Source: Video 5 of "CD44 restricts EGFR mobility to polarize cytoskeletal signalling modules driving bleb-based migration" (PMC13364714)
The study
The authors hold A375M2 human metastatic melanoma cells in a 3 µm high gap between non-adhesive (PLL-g-PEG coated) surfaces, where many form a long, persistent protrusion called a leader bleb. They use live imaging, biosensors, perturbations and optogenetics to study signalling and actin in these blebs.

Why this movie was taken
It is an optogenetic test of local Rac1 activation at the bleb tip. Grey shows FusionRed-F-tractin, a marker of actin filaments (label spelled "Fusiored"). Left: control cell with PA-Rac1(C450A), which light cannot activate. Right: cell with photoactivatable Rac1 (PA-Rac1). White circles, labelled as the activation area, mark the region at the bleb tip lit continuously with 488 nm light (about 15 µm across per the methods). Confocal imaging; the printed clock runs from 0 to about 224 s, so about 0.7 s per frame if evenly spaced. Scale bar 10 µm.

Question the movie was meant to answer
Does switching on Rac1 at the bleb tip change the bleb's shape, length or actin organisation, compared with the control?

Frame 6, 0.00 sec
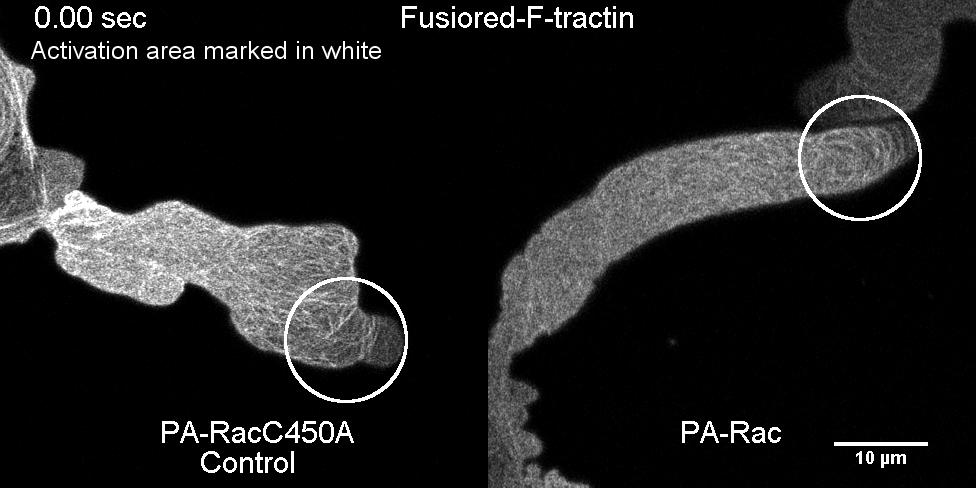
Each melanoma cell pushes out a leader bleb. In this migration mode, known from other work, myosin II squeezes the cell's cortex and raises the pressure, and cytoplasm inflates the membrane where the cortex is weak or detached. Actin then reassembles under the new membrane and flows toward the cell body, so a lasting bleb needs a tip that keeps yielding while its sides hold. Rac1 usually drives branched actin assembly through WAVE and Arp2/3. The experiment asks whether imposing that signal at the tip upsets this balance. In PA-Rac1, light releases a LOV domain that blocks Rac1; the C450A mutant stays caged, so it controls for the illumination itself.

At time zero both blebs are already extended and probably still expanding. Each ends in a cap poor in F-tractin, most obvious on the control's small terminal bulge, suggesting membrane that advanced before a dense cortex formed. Curved actin bands lie behind each cap, and are nested in the PA-Rac1 bleb; they may be cortex left behind by successive expansions. The control bleb is lobed, with a filament meshwork and a narrow neck at the cell body, whereas the PA-Rac1 bleb is a long, smooth cylinder. These differences precede any response, so each cell must be judged against its own start.

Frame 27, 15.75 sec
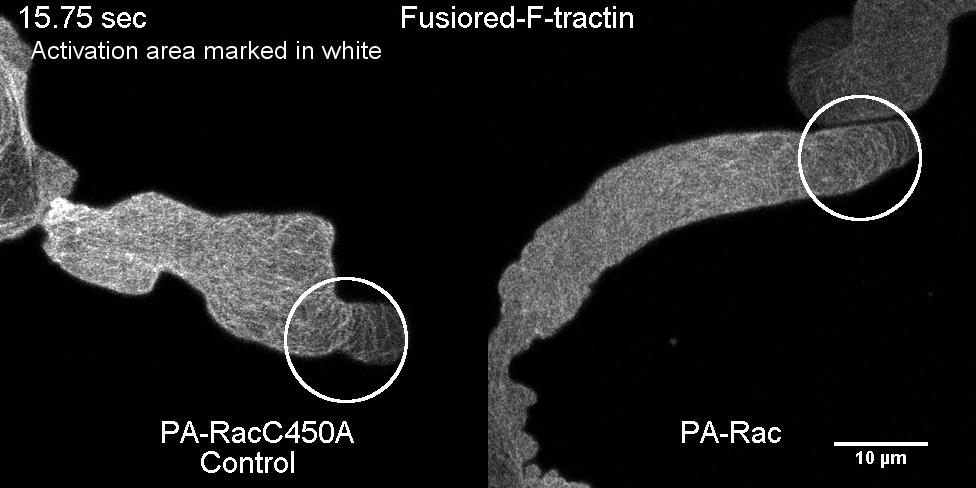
The control bleb is acting as a treadmill: its cortex flows toward the cell body while new surface forms at the tip. Its shoulder and side notch move about 2.5 µm toward the neck in step, roughly 10 µm/min, yet the tip hardly moves. Without adhesions to hold it, the outline travels with the cortex, probably pulled by myosin II, which other work finds concentrated at the leader-bleb neck (PMC4522647). The terminal bulge lengthens and widens to make up the loss, and its F-tractin-poor interior fills with transverse actin bands. This supports the idea that each small expansion leaves a band of reassembling cortex, and it means that a stationary tip is not an idle one.

The PA-Rac1 bleb keeps its smooth sides and its tip creeps forward by about 0.2 µm. Its bands and shaft cortex move toward the cell body at only 2-3 µm/min, so its flow is slower than the control's from the start. F-tractin signal in the activation area is constant until 14 s, then falls by a fifth in one frame at 15.00 s, while the shaft further back does not. That step is too fast for actin loss and probably marks the first light dose, so the earlier seconds serve as this bleb's own baseline. A neighbouring cell's F-tractin-poor bleb, mostly outside the activation area, swells over the same interval.

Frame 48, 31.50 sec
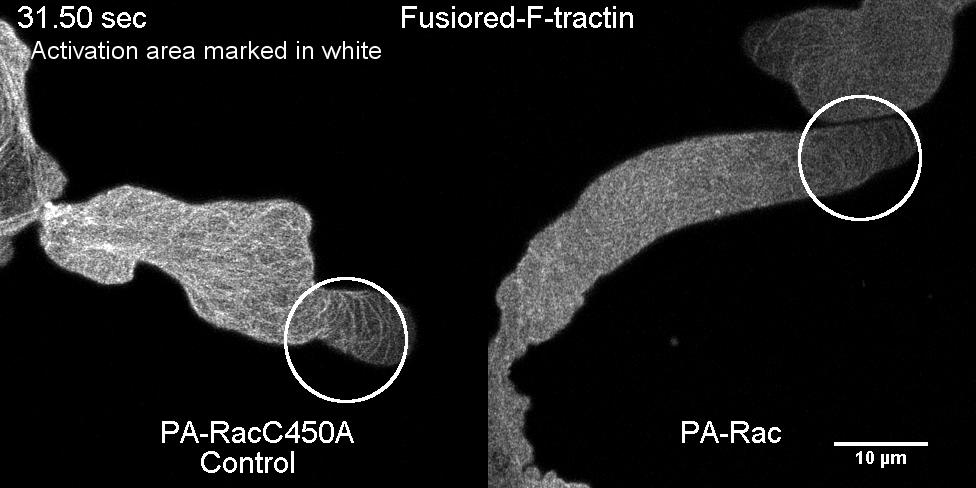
The control bleb keeps treadmilling at an almost unchanged rate: its shoulder and notch move another 2.5 µm or so toward the neck, while its tip advances about 1 µm. Nearly all the new surface is therefore still being made in the terminal extension, which lengthens and fills with arched actin bands, while the older lobes are drawn toward the cell body.

The PA-Rac1 bleb keeps its length and smooth shape, and its cortex still flows rearward at about 3-4 µm/min. F-tractin signal across the tip falls in sudden drops of 15-20% every 3.75 s, each followed by partial recovery, so the bright nested arcs fade to fainter, finer bands. The neighbour's bleb dims in the same frames only where it lies inside the activation area, so repeated light doses bleaching or darkening the probe explain most of this dimming. The partial recovery probably reflects fresh probe arriving or dark probe recovering. A loss of actin driven by Rac1 could be hidden beneath it but is not shown.

The neighbouring cell's bleb, mostly unlit, regains F-tractin signal as a narrower, F-tractin-poor lobe pushes out ahead. This directly shows cortex rebuilding behind a fresh expansion within about 15 s.

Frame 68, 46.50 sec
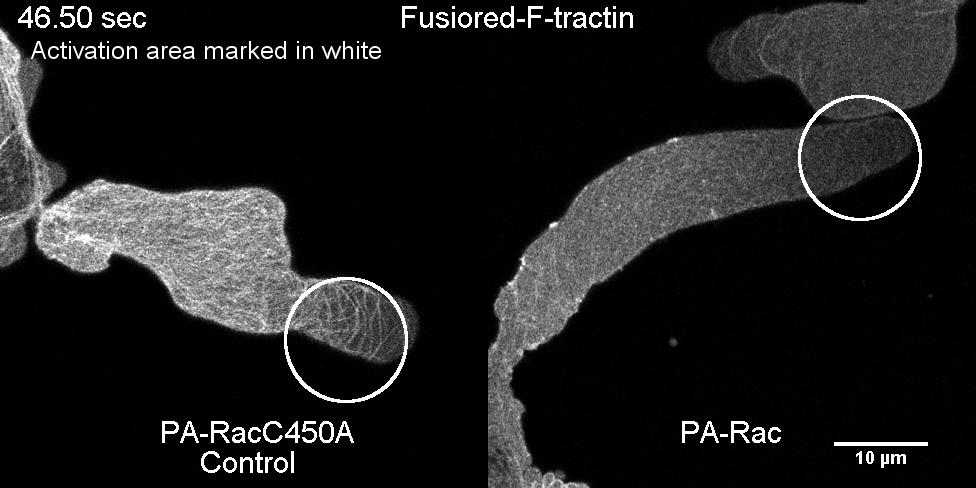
The PA-Rac1 bleb may now be starting to respond. From about 39 s, roughly 25 s after the first light dose, small F-tractin-rich spots appear and brighten along both margins of its shaft and toward its base, where the edge had been smooth; the control shows no such row. Active Rac1 could be spreading through the cytoplasm before it re-cages, building branched actin patches at the membrane. Local cortical clustering or small membrane folds could look the same, and the mostly unlit neighbour's edge also brightens, so a slight focus change may contribute. At the tip, the transverse bands have nearly vanished into a faint, uniform signal, but the signal still falls with each light dose, so bleaching remains a sufficient explanation. The control keeps crisp bands, yet its activation area shows no matching drops, so an equal bleaching dose cannot be assumed. The PA-Rac1 tip has begun to slip back, by less than 0.5 µm.

The control cortex still flows at about 10-11 µm/min, replaced by its banded terminal extension. The neighbouring cell's bleb advances about 4 µm in steps, leaving nested actin arcs that support the view of bands as former bleb fronts.

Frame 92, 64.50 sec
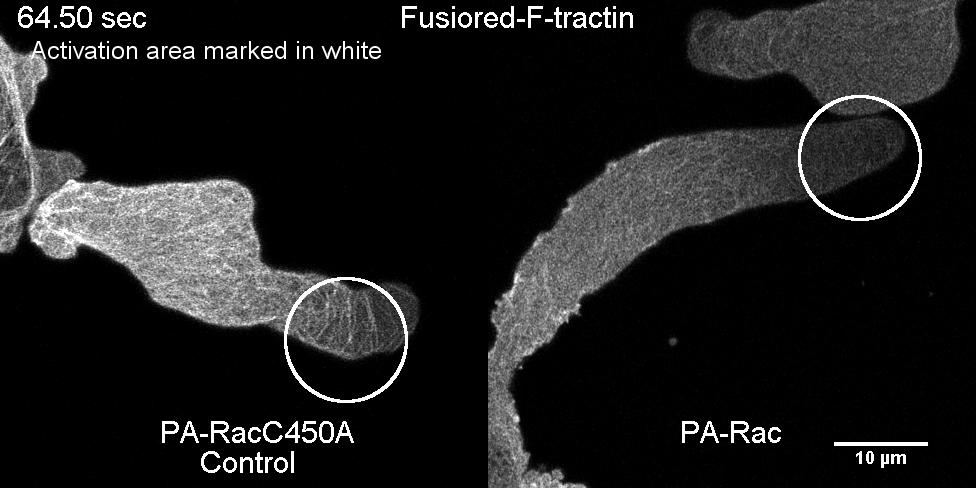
The PA-Rac1 bleb seems to have stopped replacing what its cortex carries away. Its tip draws back by about 1 µm, faster than before, so the slip is now a clear net loss, while its shaft cortex still flows rearward at about 3-4 µm/min. A fine, continuous F-tractin edge replaces the dim cap, so a more complete cortex may be resisting new expansion. The dim zone also spreads a few micrometres toward the base, as expected if the light reaches slightly beyond the marked area and cortical flow carries bleached cortex rearward. The shaft margins grow scalloped, with small projections where spots had appeared, most clearly near the base. Branched actin patches driven by spreading active Rac1 could do this, but so could membrane crumpling as the bleb loses tension.

The control keeps flowing at about 11 µm/min, but its front is turning: from about 55-60 s a rounded, F-tractin-poor cap swells from one side of the tip, outside the lit area, while the banded remainder of the tip stays behind. Its rearmost lobe shortens against the neck, where filaments converge into dense bundles, so cortex is probably compacted and dismantled there; other work finds cofilin-1 enriched at leader-bleb necks (PMC8253594). F-tractin-poor blebs also swell from the cell body beside the neck, showing that it is still pressurised.

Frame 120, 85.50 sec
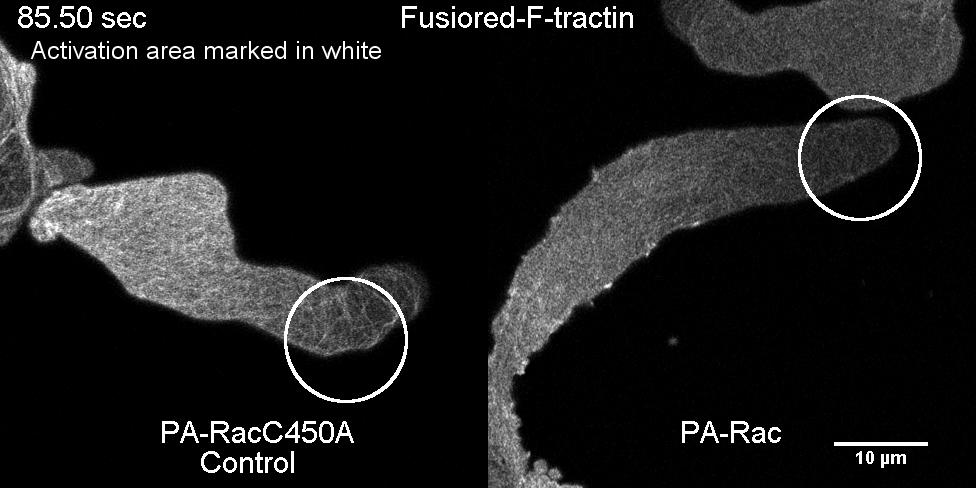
The control bleb still pairs cortical flow with new growth, now mainly at the side of its front. The F-tractin-poor lobe there, mostly outside the lit area, swells by about 2 µm and gains faint arcs by about 70-75 s, so actin reassembles beneath it within seconds. Flow slows slightly, to roughly 8 µm/min, as the rear lobe keeps shortening against the neck. Beside the neck, a cell-body bleb expands in about 5-10 s and leaves its previous F-tractin boundary inside, which directly supports membrane advancing ahead of older cortex.

The PA-Rac1 bleb does not renew its front: its tip draws back by another 0.6 µm, with only a faint mesh and no fresh cap. F-tractin-rich spots and small projections now appear on shaft margins nearer the tip, while tiny rounded protrusions cluster at the base. Spreading active Rac1 remains possible, but these rounded shapes also suit membrane folding or small blebs. The tip shows no broad actin-rich sheet.

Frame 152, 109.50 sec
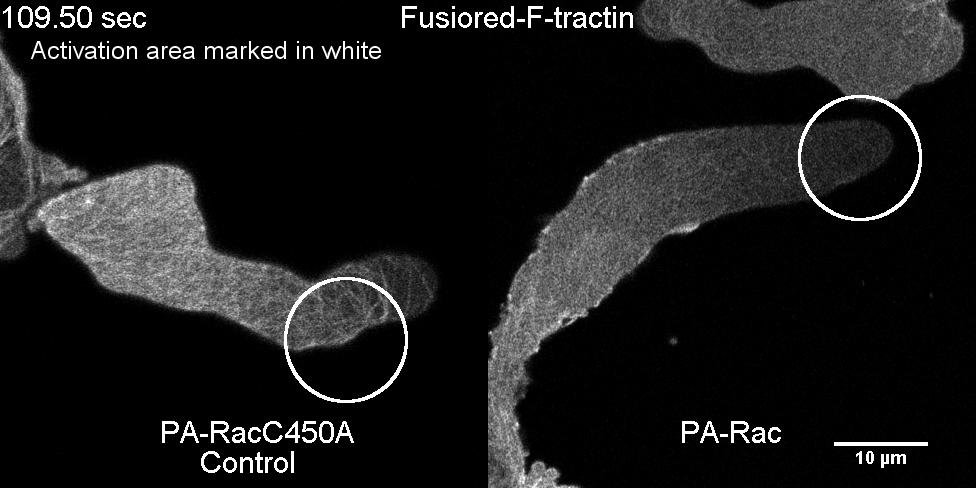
The control cell has moved its front to the side lobe, now a broad rounded cap outside most of the lit area, advancing nearly 1 µm. New arched F-tractin bands fill its base, so cortex is again assembling behind yielding membrane. The old illuminated front is carried rearward with the shoulder and notch, which flow at about 8 µm/min. At the neck, the F-tractin-rich knob shrinks to a thin tail, consistent with cortex being dismantled or drawn into the cell body. The cell-body bleb beside it narrows to a point, probably as its rebuilt cortex contracts.

The PA-Rac1 bleb still makes no new front: its tip recedes roughly another 0.6 µm, its bands are gone, and the F-tractin-poor zone spreads further down the shaft, probably as bleached probe mixes and flows rearward. F-tractin patches line more of both margins. A lower-margin patch barely moves after about 94 s while the cortex beside it still flows at 2-3 µm/min, so the patch seems anchored or continually rebuilt at that stretch of membrane rather than carried along. This bleb's flow was already that slow before the light, so its speed is not a Rac1 effect. Local branched actin or membrane folding remain possible; no lamellipodium-like sheet appears.

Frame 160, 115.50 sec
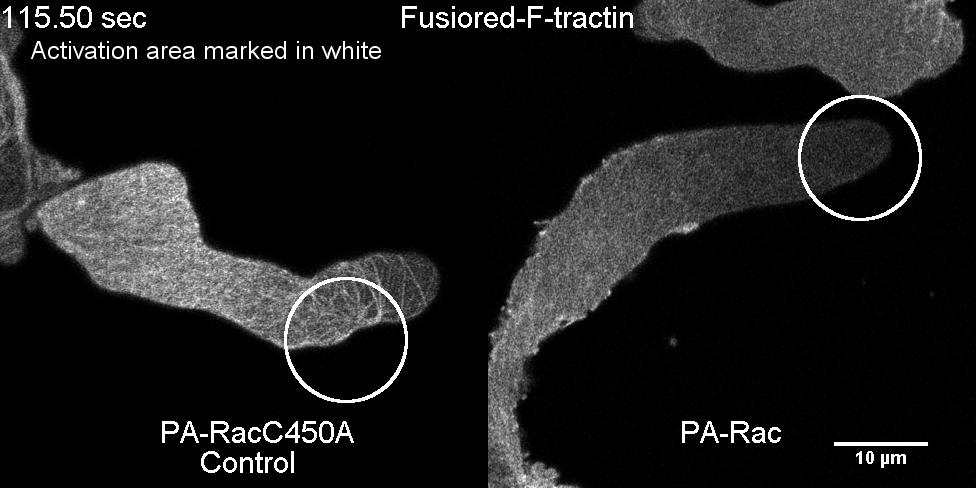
The control bleb keeps rebuilding cortex behind its new side front. Its shoulder and notch move about 0.6 µm toward the neck in 6 s, close to the earlier flow rate, while the lobe's tip barely moves. Arched F-tractin bands now span most of the lobe, leaving only a small F-tractin-poor cap, so actin has probably spread under membrane that recently yielded. In the last frame the outer bleb suddenly sharpens while the neck and cell body stay dim, so a focus shift partway through the scan overstates how fast the bands assembled.

The PA-Rac1 bleb still holds a nearly stationary, faint, band-free tip with no new cap. A thin projection about 1 µm long appears on its outer margin near the base and persists, and the F-tractin-rich patch on the opposite margin stays nearly in place as it becomes more compact. The margin is therefore still being remodelled far from the lit tip. Local actin assembly or a drawn-out membrane fold could produce the projection; its shape alone cannot establish Rac1 activity there.

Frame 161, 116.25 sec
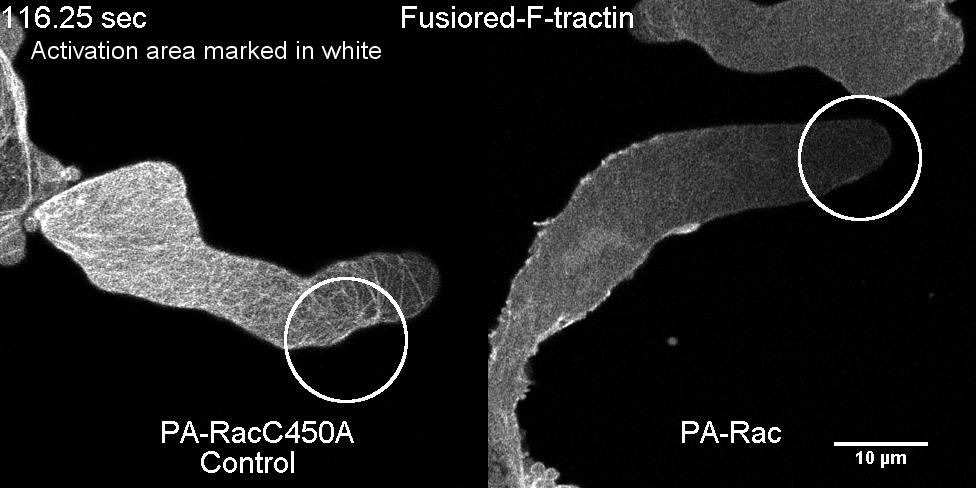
Neither bleb visibly changes shape in this 0.75 s: both outlines, tips and the control's arched front bands stay in place. F-tractin now sharpens in the control's cell body, neck and rear lobe, completing the focus shift that had already reached its front, and the PA-Rac1 shaft and base sharpen too. This is far faster than cortex could rebuild, so it is not an actin change.

The clearer view does show how actin is arranged. In the control's rear lobe, filaments run lengthwise and converge on the neck, as expected where flowing cortex is gathered and probably dismantled. The cell-body bleb that seemed to narrow to a point ends in tiny rounded buds, probably small blebs or folds left as its cortex contracts.

In the PA-Rac1 bleb, F-tractin is concentrated along the shaft margins, with beaded patches and rounded projections toward the base, while the lit tip stays faint and has no actin-rich sheet. The marginal patches therefore belong to the edge, but branched assembly and membrane folding both still fit.

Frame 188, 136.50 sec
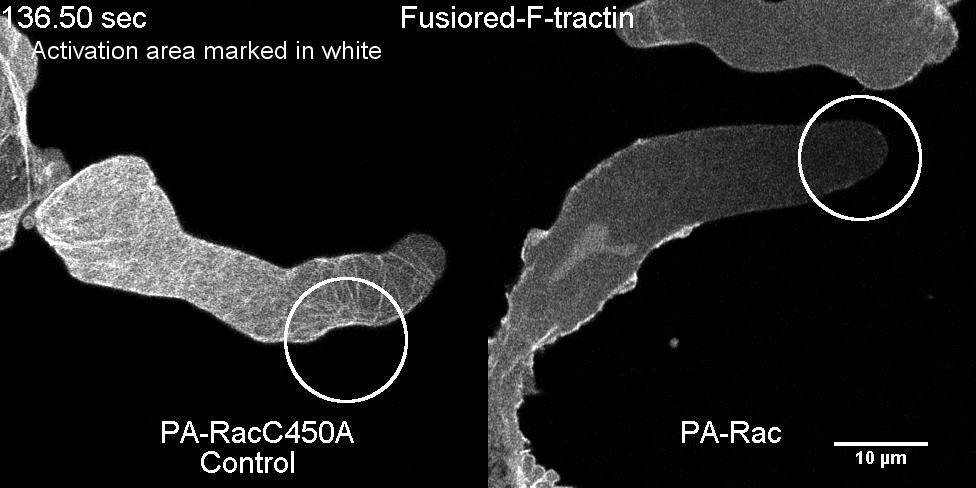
The control bleb still exchanges old cortex for new surface. Its shoulder and notch move another 2-3 µm toward the neck, about 7-9 µm/min, shortening the rear lobe, while the side front pushes out a narrower, F-tractin-poor cap that turns further from the lit area by 1-2 µm. Arched bands remain behind it. Beside the neck, the contracted cell-body bleb swells again from about 123 s and leaves its bright old boundary inside, so the same site can yield, rebuild and yield again.

The PA-Rac1 bleb makes no new front: its faint, band-free tip recedes by at most 0.3 µm. Near its base, the thin projection gives way to a rounded, F-tractin-rimmed bulge by about 130 s, and similar bulges form on the opposite margin. These shapes favour small blebs or membrane folds over broad ruffles, though Rac1-driven actin could still contribute. A branched F-tractin-rich patch also becomes clear inside the shaft, but shifting focus may have revealed it, so its formation cannot be assigned to Rac1.

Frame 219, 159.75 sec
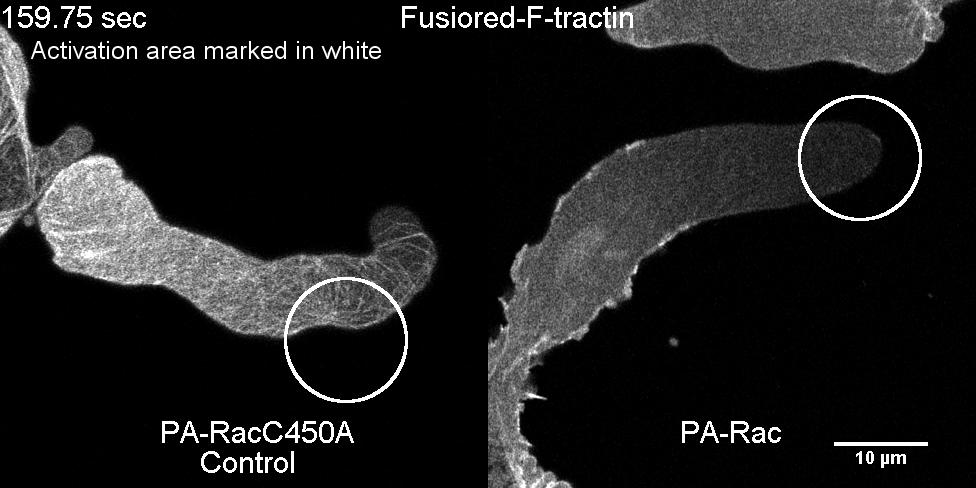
The control bleb keeps flowing but now bends its front back toward the cell body. Its shoulder and notch move about 2.5 µm toward the neck (roughly 6-7 µm/min, slower than before), and the rear lobe shortens and becomes blunter, as expected if cortex is dismantled there. The F-tractin-poor cap advances about 4 µm, one side yielding while new arcs reinforce the outer bend. Beside the neck, the cell-body bleb's old boundary fades by about 148 s, then a narrower lobe bursts out by 152 s, so actin breaks down inside as membrane yields again.

The PA-Rac1 bleb makes no new cap, and its tip recedes another 0.6 µm. Small F-tractin-rich stretches now stand out on the rim of the lit tip itself, the first local enrichment there, but they stay narrow. A bright shaft-margin patch moves only about 1 µm, consistent with the slow flow this bleb had before the light. Toward the base, rounded bulges become angular and a sharp F-tractin-rich spike appears by about 152 s, so actin-supported protrusion or pinched membrane now fits better than blebbing alone. The internal patch blurs, through disassembly or focus drift. The mostly unlit neighbour also retracts with marginal knobs, so such shapes are not specific evidence of Rac1.

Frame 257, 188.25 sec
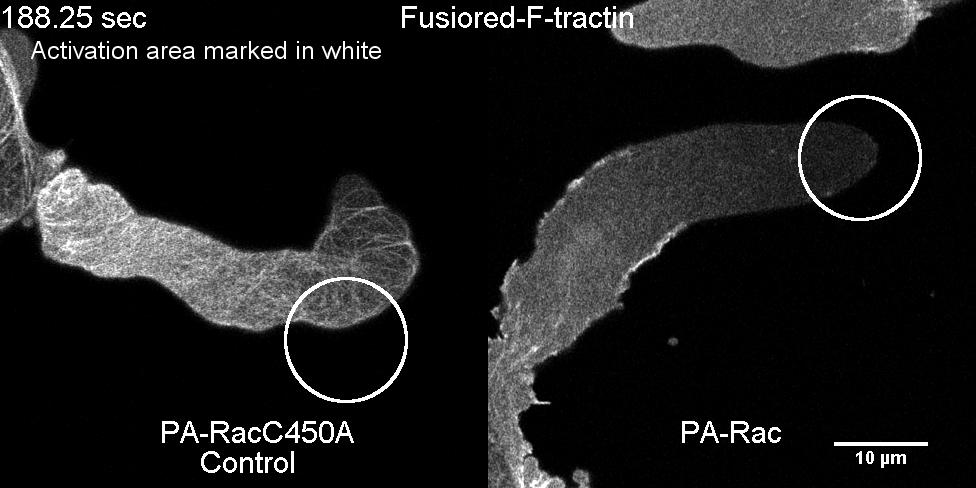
The control bleb keeps making a new front while its old cortex moves rearward at a similar or slightly slower rate. The junction behind its rear lobe shifts nearly 3 µm toward the neck (5-6 µm/min), and that lobe shrinks and buckles into two humps, as if cortex arrives faster than it is dismantled. By about 169 s F-tractin-poor membrane swells along the inner side of the bent front, then a narrower cap pushes out 3-4 µm by 188 s as long filaments and arcs fill in behind. On the cell body, the bleb beside the neck contracts into an F-tractin-rich bud while another inflates nearby by 184 s, so contraction in one place coincides with yielding in another.

The PA-Rac1 tip recedes another 0.5 µm or so without a cap, and narrow F-tractin-rich spots persist on its rim. The lower-margin patch extends into a scalloped, F-tractin-rich edge but barely moves. The basal spike has now lasted over 30 s, longer than these small blebs typically do, favouring actin support, although a pinched membrane fold remains possible and Rac1 activity there is unproven.

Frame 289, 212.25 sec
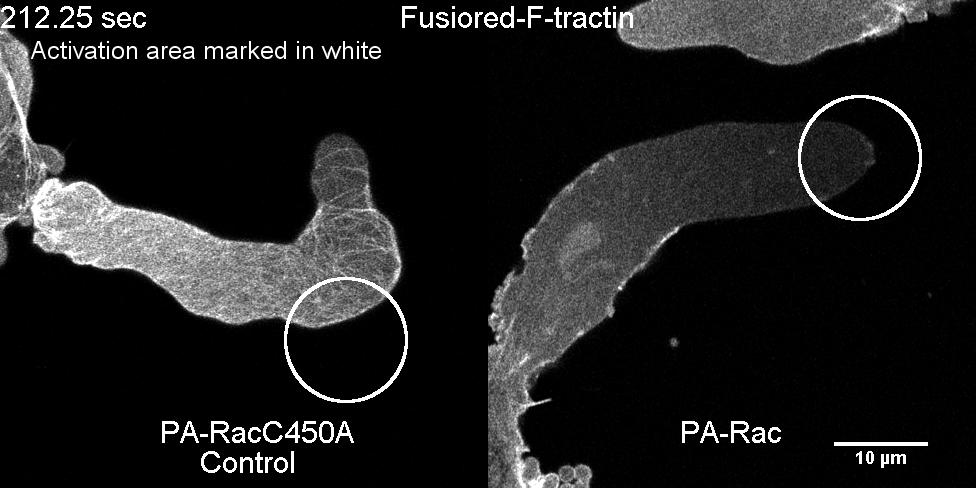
The control bleb now directs its growth into a secondary lobe, while its older cortex still drains toward the cell body. The F-tractin-poor cap advances about 4-5 µm fairly steadily, away from the lit area. By 212 s arcs cross it above a pinched base, as expected if new cortex follows the membrane within seconds and contracts behind it. The bend, inner corner and rear-lobe junction each shift about 2-3 µm toward the neck (5-7 µm/min), and the rear lobe shrinks further. Beside the neck, a rounded bleb swells from the contracted bud by about 204 s.

The PA-Rac1 tip recedes at most 0.5 µm. By about 200 s its end flattens and carries a more F-tractin-rich stretch of rim, peaking at about twice the signal inside, which then draws into a tiny point: local cortical actin or a membrane fold, not a broad sheet. Actin may thus be gathering on the very membrane that no longer advances. The lower-margin patch thins, though a focus change near 200 s may contribute. The internal patch returns as the image sharpens, so its earlier blurring was probably focus drift. The basal spike has persisted about 60 s, strengthening the case for actin support.

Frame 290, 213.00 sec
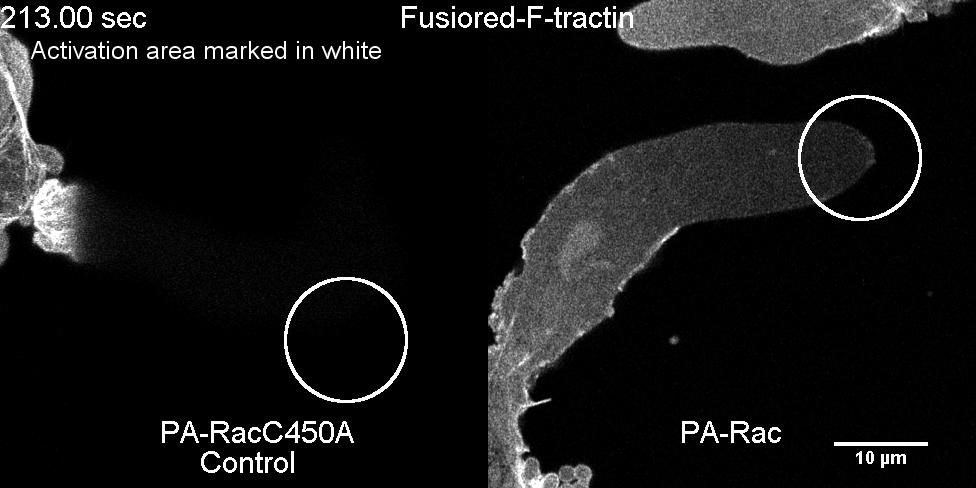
The control bleb shows no reliable change here, although nearly all F-tractin signal from its shaft, bend and new lobe disappears within 0.75 s. The loss begins at a straight cut across the bleb close to the neck that ignores its lobes and bundles, and everything on the cell-body side of the cut keeps its position, brightness and sharp filaments. A ruptured bleb would recoil and pull on the neck, and actin turnover in this movie takes seconds, so an abrupt loss of focus or light partway through the scan is the best explanation. A faint ghost still fills the bleb's former outline, which also argues against collapse. PA-Rac1(C450A) cannot be light-activated, so Rac1 activation is not a candidate cause.

The PA-Rac1 bleb is unchanged over the same interval: its faint tip, terminal actin point and basal spike all persist.

